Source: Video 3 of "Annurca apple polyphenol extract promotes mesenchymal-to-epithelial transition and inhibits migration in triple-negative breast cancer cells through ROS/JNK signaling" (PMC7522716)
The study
The authors use cultured human triple-negative breast cancer cells to test what a polyphenol extract of Annurca apples (APE) does to cell migration, cell shape and migration-related proteins, and whether reactive oxygen species and JNK signalling are involved.

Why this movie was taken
It is one of a dose series (untreated control and 100, 200 and 300 µM catechin equivalents, EqC, of APE) in a wound-scratch assay. This one shows MDA-MB-231 cells, a mesenchymal-like line, with 200 µM EqC APE. A confluent monolayer was scratched with a pipette tip, washed to remove debris, and incubated with the extract. Single panel, monochrome phase contrast, 5x objective, no fluorescent marker; the cell-free band is the scratch. Cells were kept at 37 °C and 5% CO2. Frames are 20 min apart; the printed clock runs from 00:00 to 28:00 h:m. Scale bar 200 µm. The authors measured the cell-free area over time. The untreated control is a separate movie.

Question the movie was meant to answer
In the presence of this dose of extract, does the cell-free area change over time, and if so how much and how fast?

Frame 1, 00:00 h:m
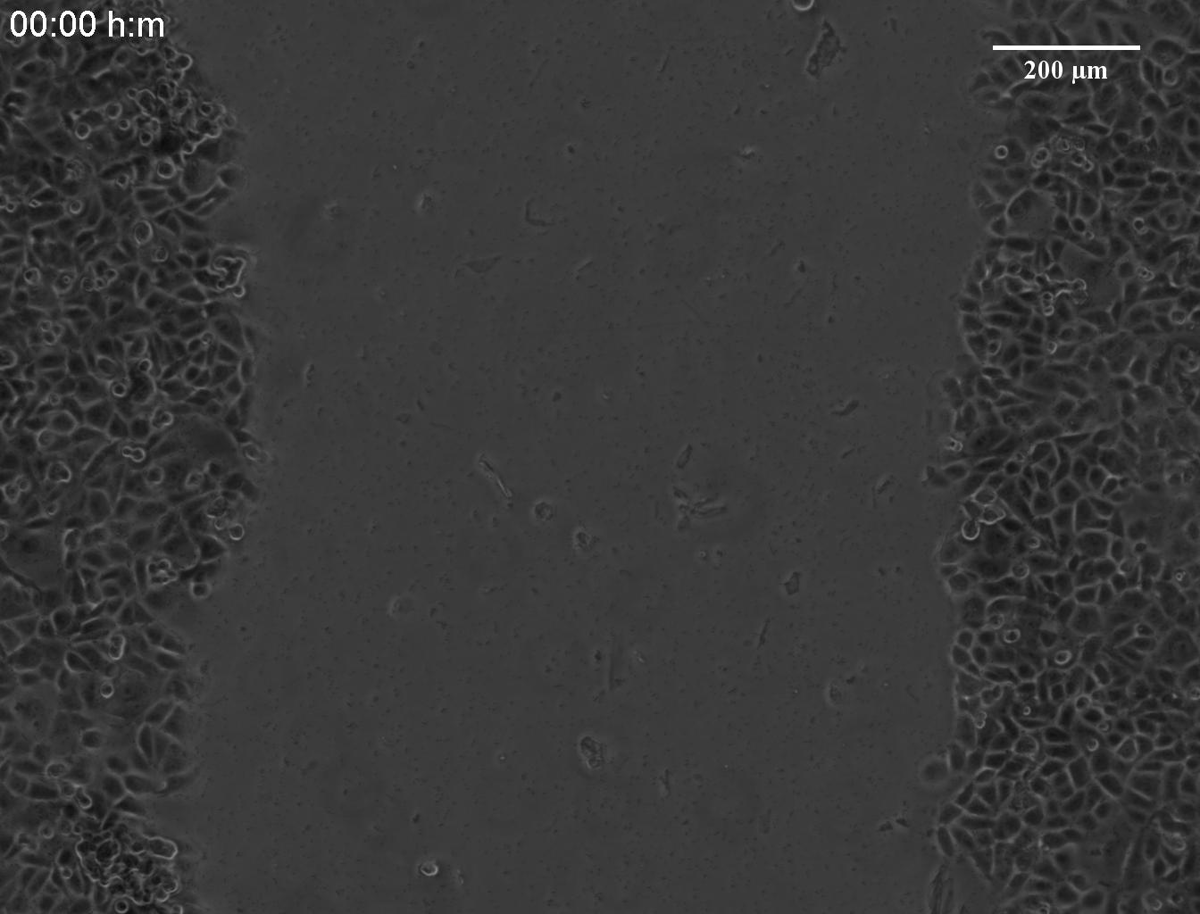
Two sheets of MDA-MB-231 breast cancer cells face each other across bare substrate about 1 mm wide, where the pipette tip has stripped away a confluent monolayer. These cells are mesenchymal-like; from other work they make little E-cadherin and tend to migrate as loosely attached individuals, pushing out actin-rich lamellipodia, gripping matrix through integrin adhesions and pulling the rear forward with myosin. Losing neighbours on one side releases contact inhibition and gives edge cells a free direction to move. Division can also help fill a gap, so closure over 28 h is not purely migration. The extract at 200 µM EqC could weaken protrusion, adhesion or survival, possibly through reactive oxygen species and JNK, though phase contrast reports only cell shape, position and coverage.

At time zero the cells have hardly responded. Packed, mostly polygonal cells run right up to both margins, and few edge cells do more than bulge slightly into the gap. Among them in the right-hand sheet lie a few much larger, flatter cells with visible nuclei; they were there before the extract could act. Rounded, phase-bright cells sit singly and in clumps on the sheets, probably a mix of dividing, loosened and scratch-damaged cells, so they cannot yet be blamed on the extract either. The gap holds only scattered remnants, making these margins the baseline for any advance.

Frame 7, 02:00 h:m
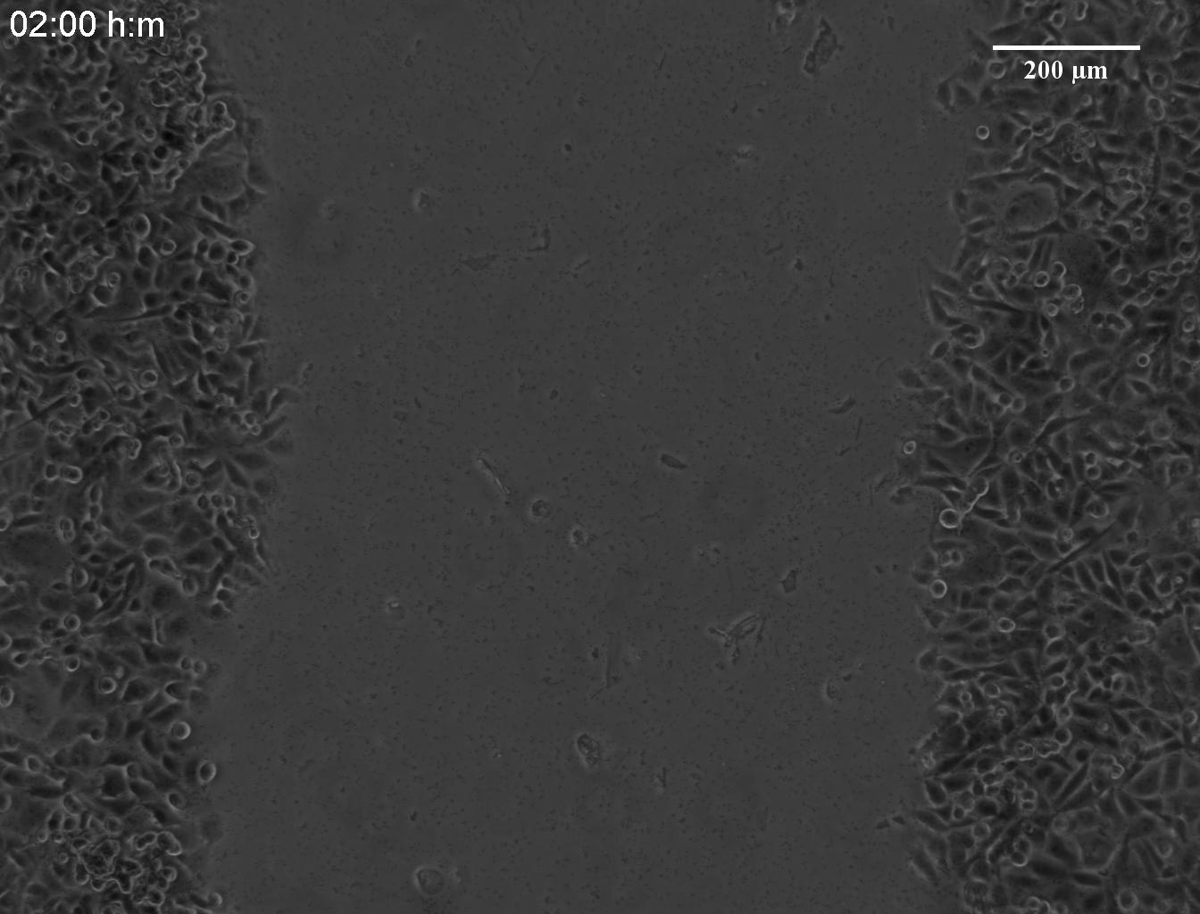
Both sheets have begun to migrate into the wound, so 200 µM EqC extract has not blocked the initial response. The margins advance unevenly, by roughly 20–50 µm per side in the further-advanced stretches, and most of the gap stays open. Edge cells that were compact polygons now stretch and point into the gap. On one margin an elongated group reaches out within the first hour, and others follow. Probably actin-driven protrusion and new integrin adhesions are pulling these cells forward, though neither is resolved here. The front stays ragged but attached, with no cells yet crossing the gap alone.

Cells far behind the edge also lose their tight polygonal packing, becoming spindle-shaped or rounded. This is wider than a response confined to free-edge cells; loosened contacts, recovery from washing or an effect of the extract could all contribute, and only the control could separate them. More rounded, phase-bright cells appear, but division, weaker adhesion and stress cannot be told apart. Two hours is too short for division to explain much of the advance.

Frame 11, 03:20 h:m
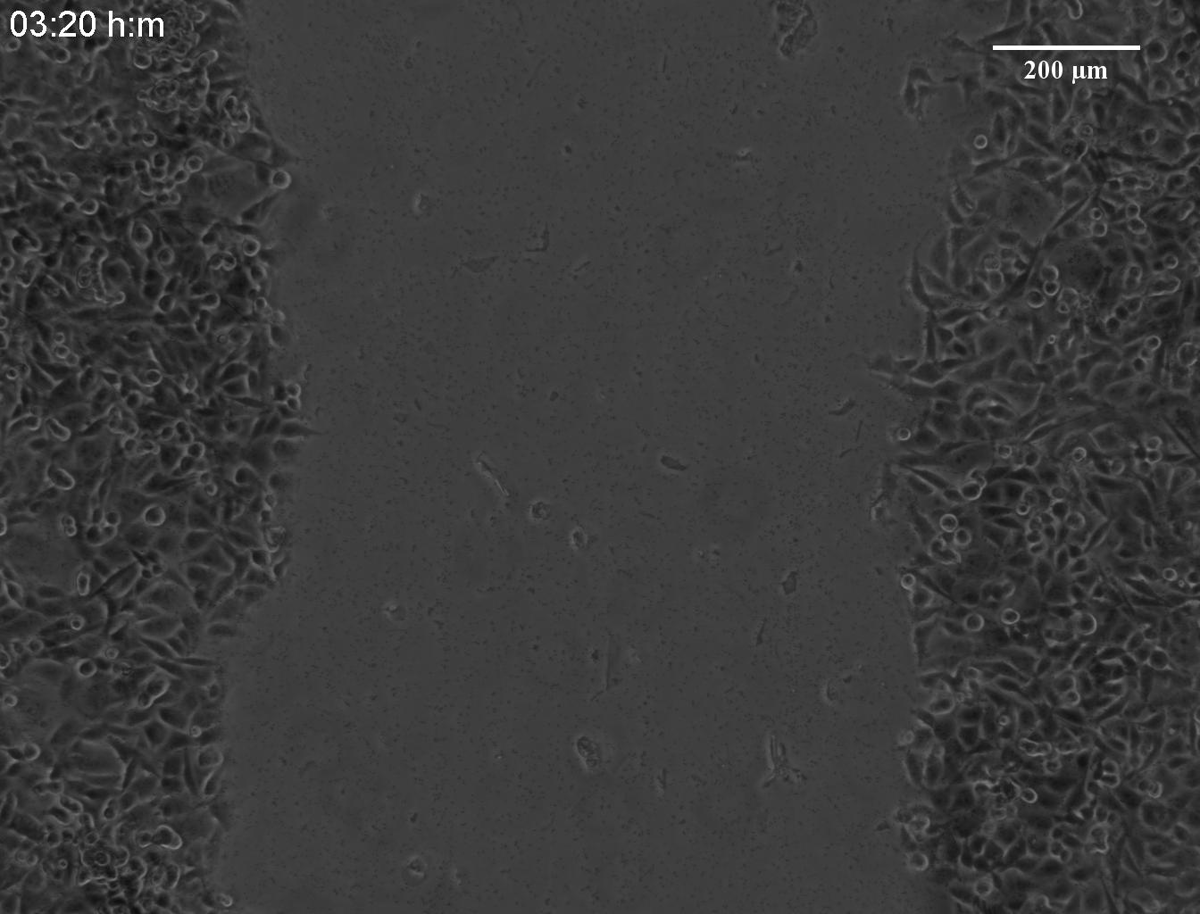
Both fronts keep migrating into the wound under 200 µM EqC, in local bursts. Most stretches gain roughly 10–30 µm per side in 80 min and the leading points up to about 50 µm, while other stretches barely move. Edge cells taper into pointed leaders. One near the top of the right-hand sheet has moved ahead of its neighbours and seems joined to them only by a thin process. This loose coupling suits a mesenchymal line: leaders probably pull by their own protrusion and adhesion rather than dragging a cohesive sheet.

Edge cells also round up without the front collapsing. On the left-hand margin, one pointed cell becomes a bright sphere within 20 min, through either mitotic entry or loss of adhesion. Lower on that margin, a rounded cell at the tip gives way to a small cluster by 03:00, probably by dividing, although neighbours could have moved in. At least some rounding may therefore be proliferation rather than extract toxicity.

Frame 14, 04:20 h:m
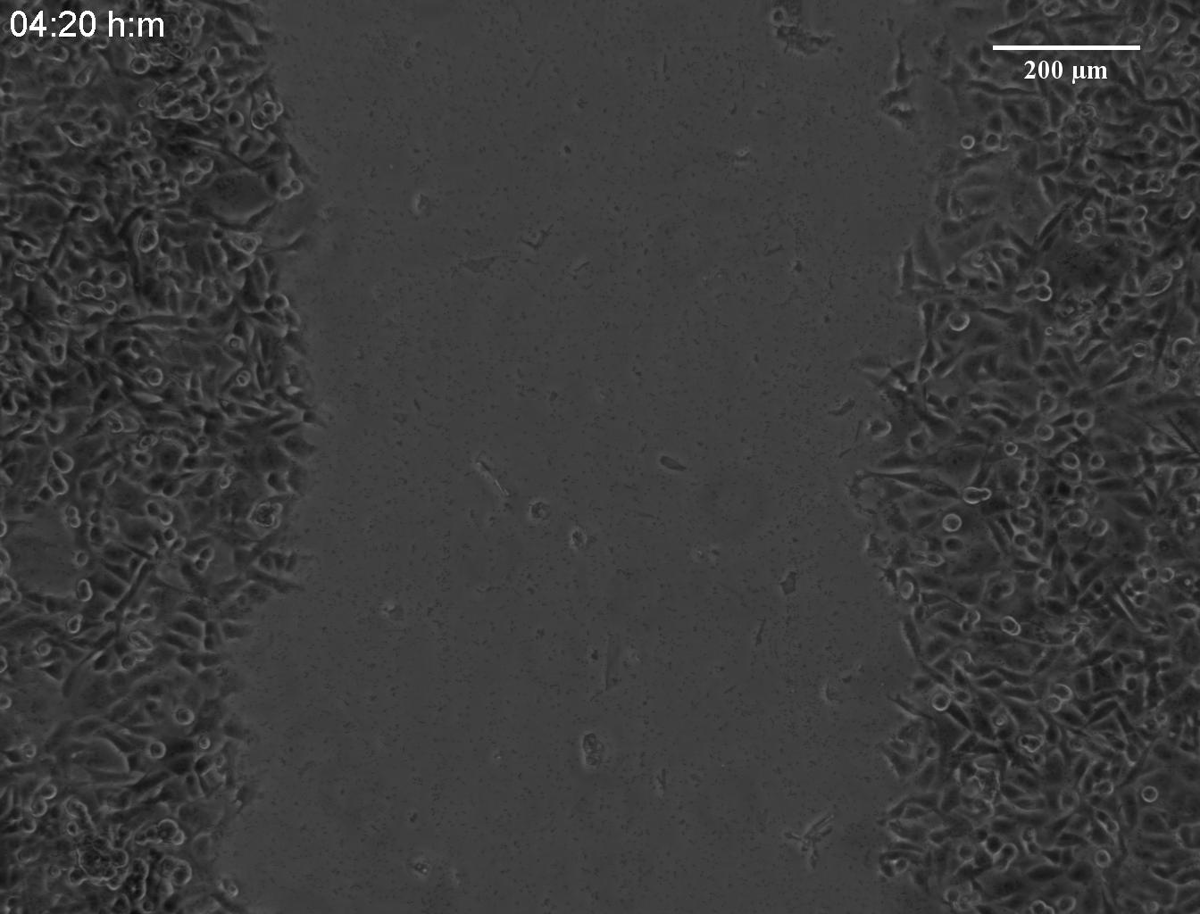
Both fronts keep migrating into the wound under 200 µM EqC, and stretches that had lagged now join in. Most of the margin gains roughly 15–35 µm per side in this hour, including the recessed lower part of the left-hand sheet, while the most advanced points nearby gain less. This keeps the front ragged without letting a few leaders run away from it. The upper-right leader moves about 20 µm further out and changes shape, but stays close to the sheet, so dispersal of single cells still contributes little.

Rounding still does not mean loss from the sheet. The edge cell that became a sphere on the upper left margin now has a small pair in its place, favouring mitosis over detachment. Inside the right-hand sheet, a bright cell becomes two-lobed, possibly in cytokinesis. A rounded cell on the right margin shifts about 30 µm into the wound, remaining bright and compact, so it could be crawling weakly attached or being pushed from behind.

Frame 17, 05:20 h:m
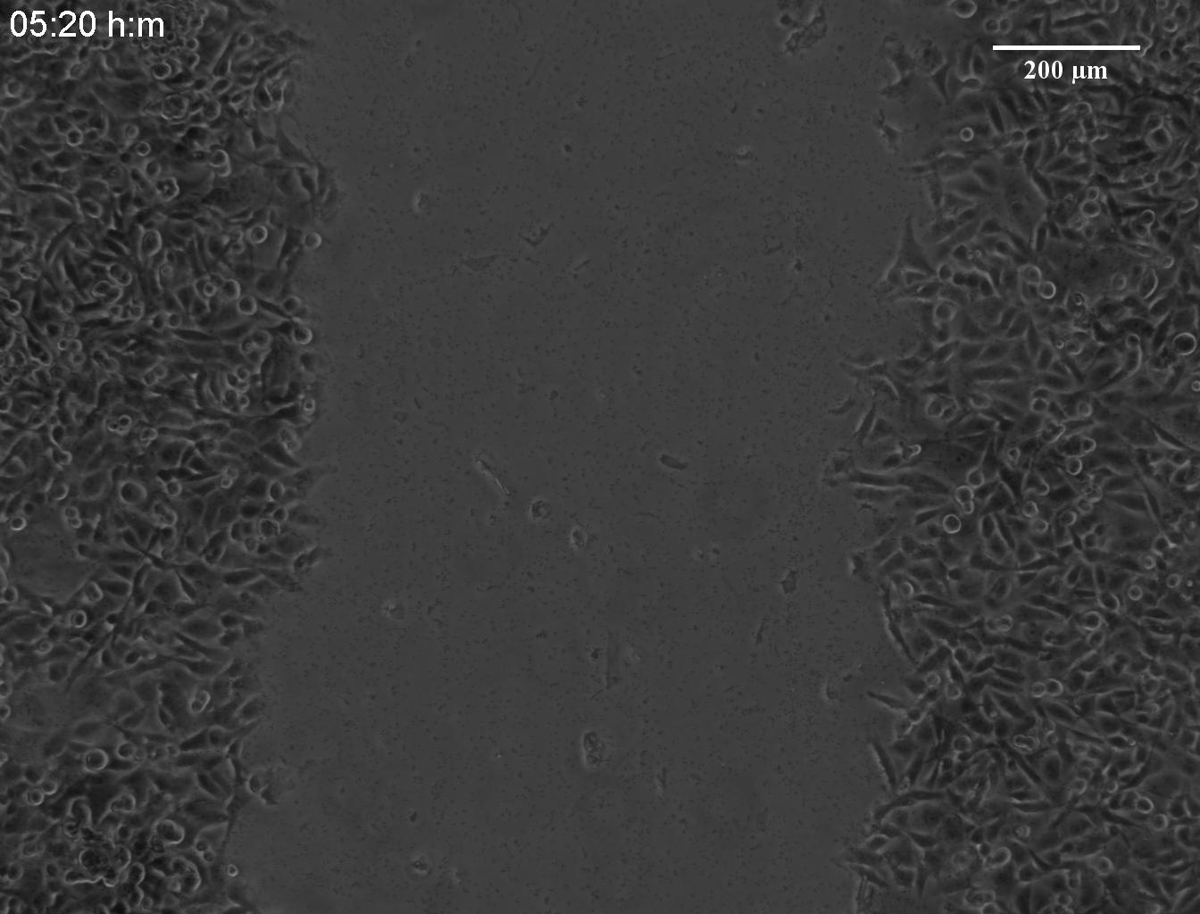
Both fronts keep migrating into the wound under 200 µM EqC, but unevenly. The lower parts of both sheets and the protruding middle of the right-hand sheet gain roughly 20–45 µm, while much of the left-hand middle hardly moves.

Rounding probably contributes to that local stall. A pointed edge cell there becomes a bright sphere within 20 min and stays in place for about 40 min, and other rounded cells dot the same margin. A rounded cell loses its broad lamella and most of its traction, whether through mitosis or weakened adhesion. On the upper left margin, the small pair gives way by 04:40 to flattened cells that lie elongated at the advancing edge by 05:20. If these are the same cells, they are daughters that respread and resumed migrating, which strengthens the mitosis reading.

The upper-right leader group loosens further. At 04:40 it consists of two cell bodies joined by a thin strand; by 05:20 the strand is gone. The upper body has spread cells close behind it, but the lower one lies on its own a few tens of micrometres ahead of its neighbours. Probably the link failed under tension as each part pulled its own way, so brief single-cell separation does occur at this front.

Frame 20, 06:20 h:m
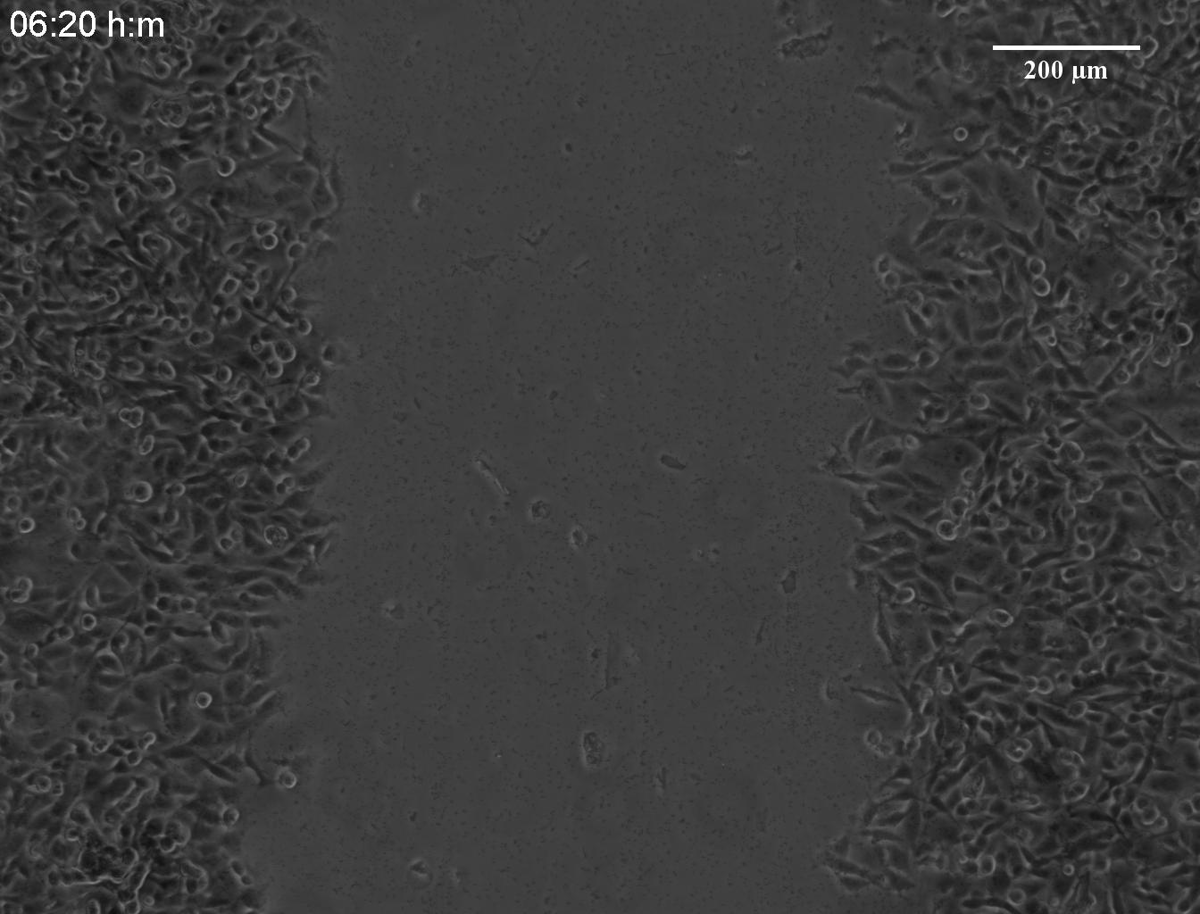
Both fronts keep migrating into the wound under 200 µM EqC, but the advance has shifted to recessed stretches. The upper and lower parts of the left-hand sheet gain roughly 25–35 µm and the upper part of the right-hand sheet up to about 60 µm, because elongated followers there reach the cell that lay alone at 05:20. The right-hand middle, furthest forward, gains only about 10 µm, so followers keep filling in behind stalled leaders. Most of the gap, about 0.7–0.8 mm, remains open.

Edge cells also switch quickly between spread and rounded states. On the upper right margin, a compact cell at the foot of a broad triangular one is a sphere by 05:40 and a pair by 06:00, a pace that fits division, while the triangular cell thins until it is barely visible. Lower on that margin, an elongated cell shortens over 20 min, then rounds up slightly ahead of the sheet without visibly splitting, so weakened adhesion is equally possible. At the lower left, a cell moves about 40 µm outward behind a broad fan-shaped lamella and then rounds on the ground it has gained. The lamella probably did the pulling, and rounding followed the displacement.

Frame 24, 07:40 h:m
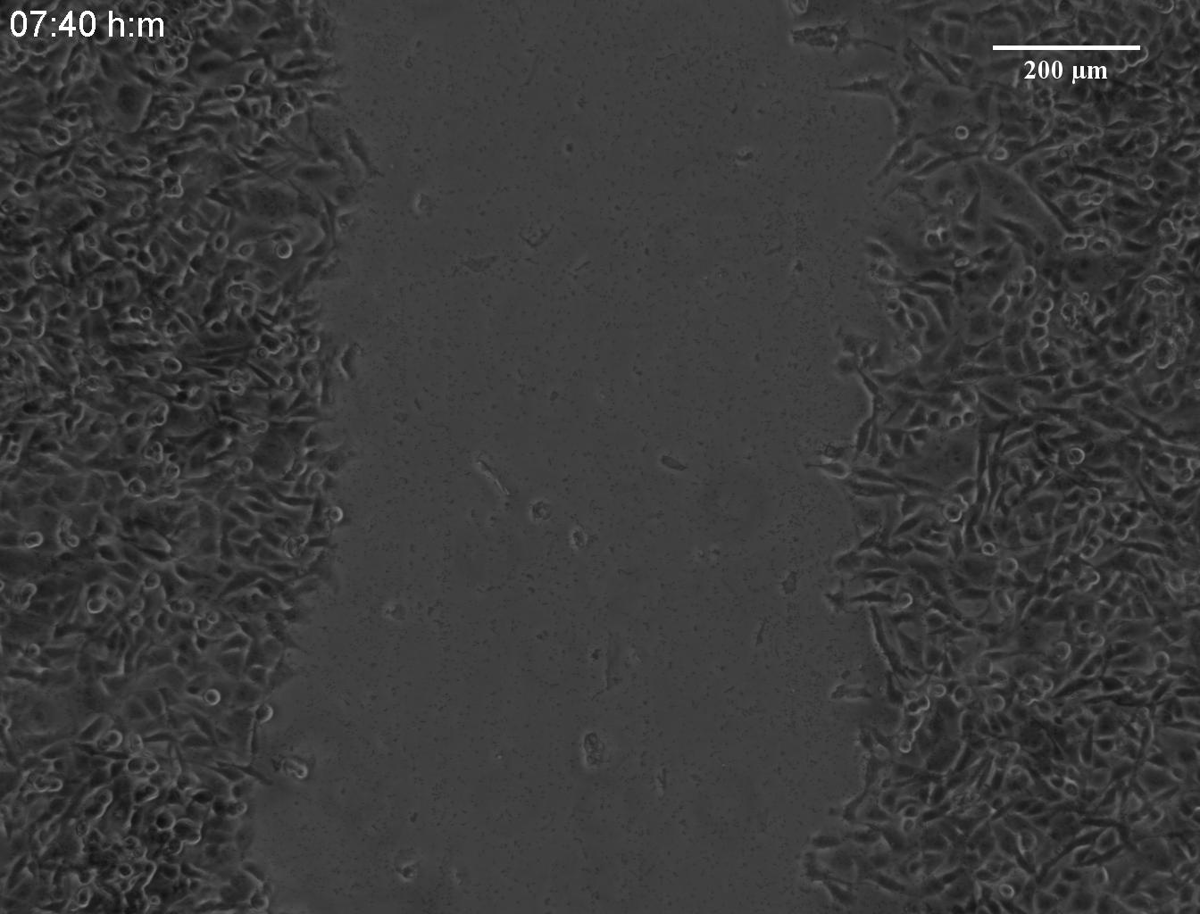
Both fronts keep migrating into the wound under 200 µM EqC, still unevenly, leaving roughly 0.65–0.8 mm open. The upper left-hand and uppermost right-hand margins extend pointed cells about 40–55 µm, and the recessed part of the right-hand sheet below its middle gains about 30–50 µm. Much of the left-hand middle and bottom gains 20 µm or less.

The leader in the right-hand middle lengthens its tip by about 30 µm up to 07:20, then pulls back slightly as its body becomes brighter and rounder. Protrusion is therefore still working, but the new hold does not yet carry the whole cell forward.

Below it, a spindle-shaped cell draws in its trailing process, is compact and separate from the sheet at 07:20, and has elongated again by 07:40. Actomyosin contraction with release of rear adhesions probably explains this, and the re-spreading argues against lasting loss of adhesion. The rounded lower-left cell stays almost in place and now looks two-lobed, from either division or early re-spreading.

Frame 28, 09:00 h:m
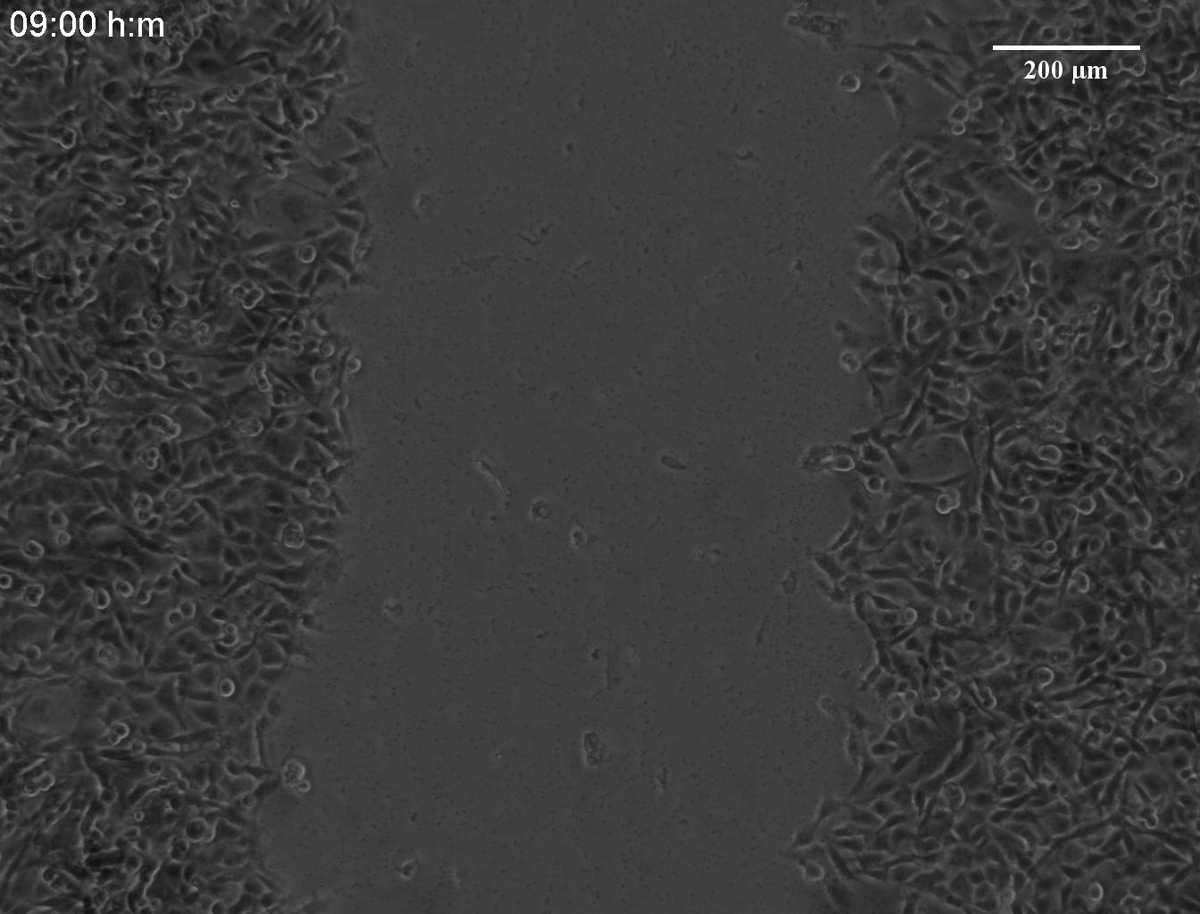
Both fronts keep migrating into the wound under 200 µM EqC, and the upper half of the left-hand sheet now contributes most. Followers there fill a recess between pointed cells, gaining roughly 20–45 µm and straightening the margin, while the left-hand middle and bottom mostly gain 20 µm or less. Much of the right-hand front gains 25 µm or less and part of its top recedes, leaving about 0.6–0.8 mm open.

Just behind the upper left margin, a cell rounds up by 08:00, looks paired by 08:40 and has given way to flattened cells by 09:00, a sequence and pace that fit mitosis and respreading. On the left-hand middle edge, a crescent-shaped cell also becomes a sphere by 08:00, but its fate is unclear as the sheet catches up around it.

Leaders on the right are less productive. The pointed upper cell abandons its elongated shape for an isolated sphere by 09:00, while the middle leader's site holds a bright, compact cluster. Mitosis or lost adhesion could explain both. The lower-left pair remains rounded and nearly stationary, arguing against early re-spreading.

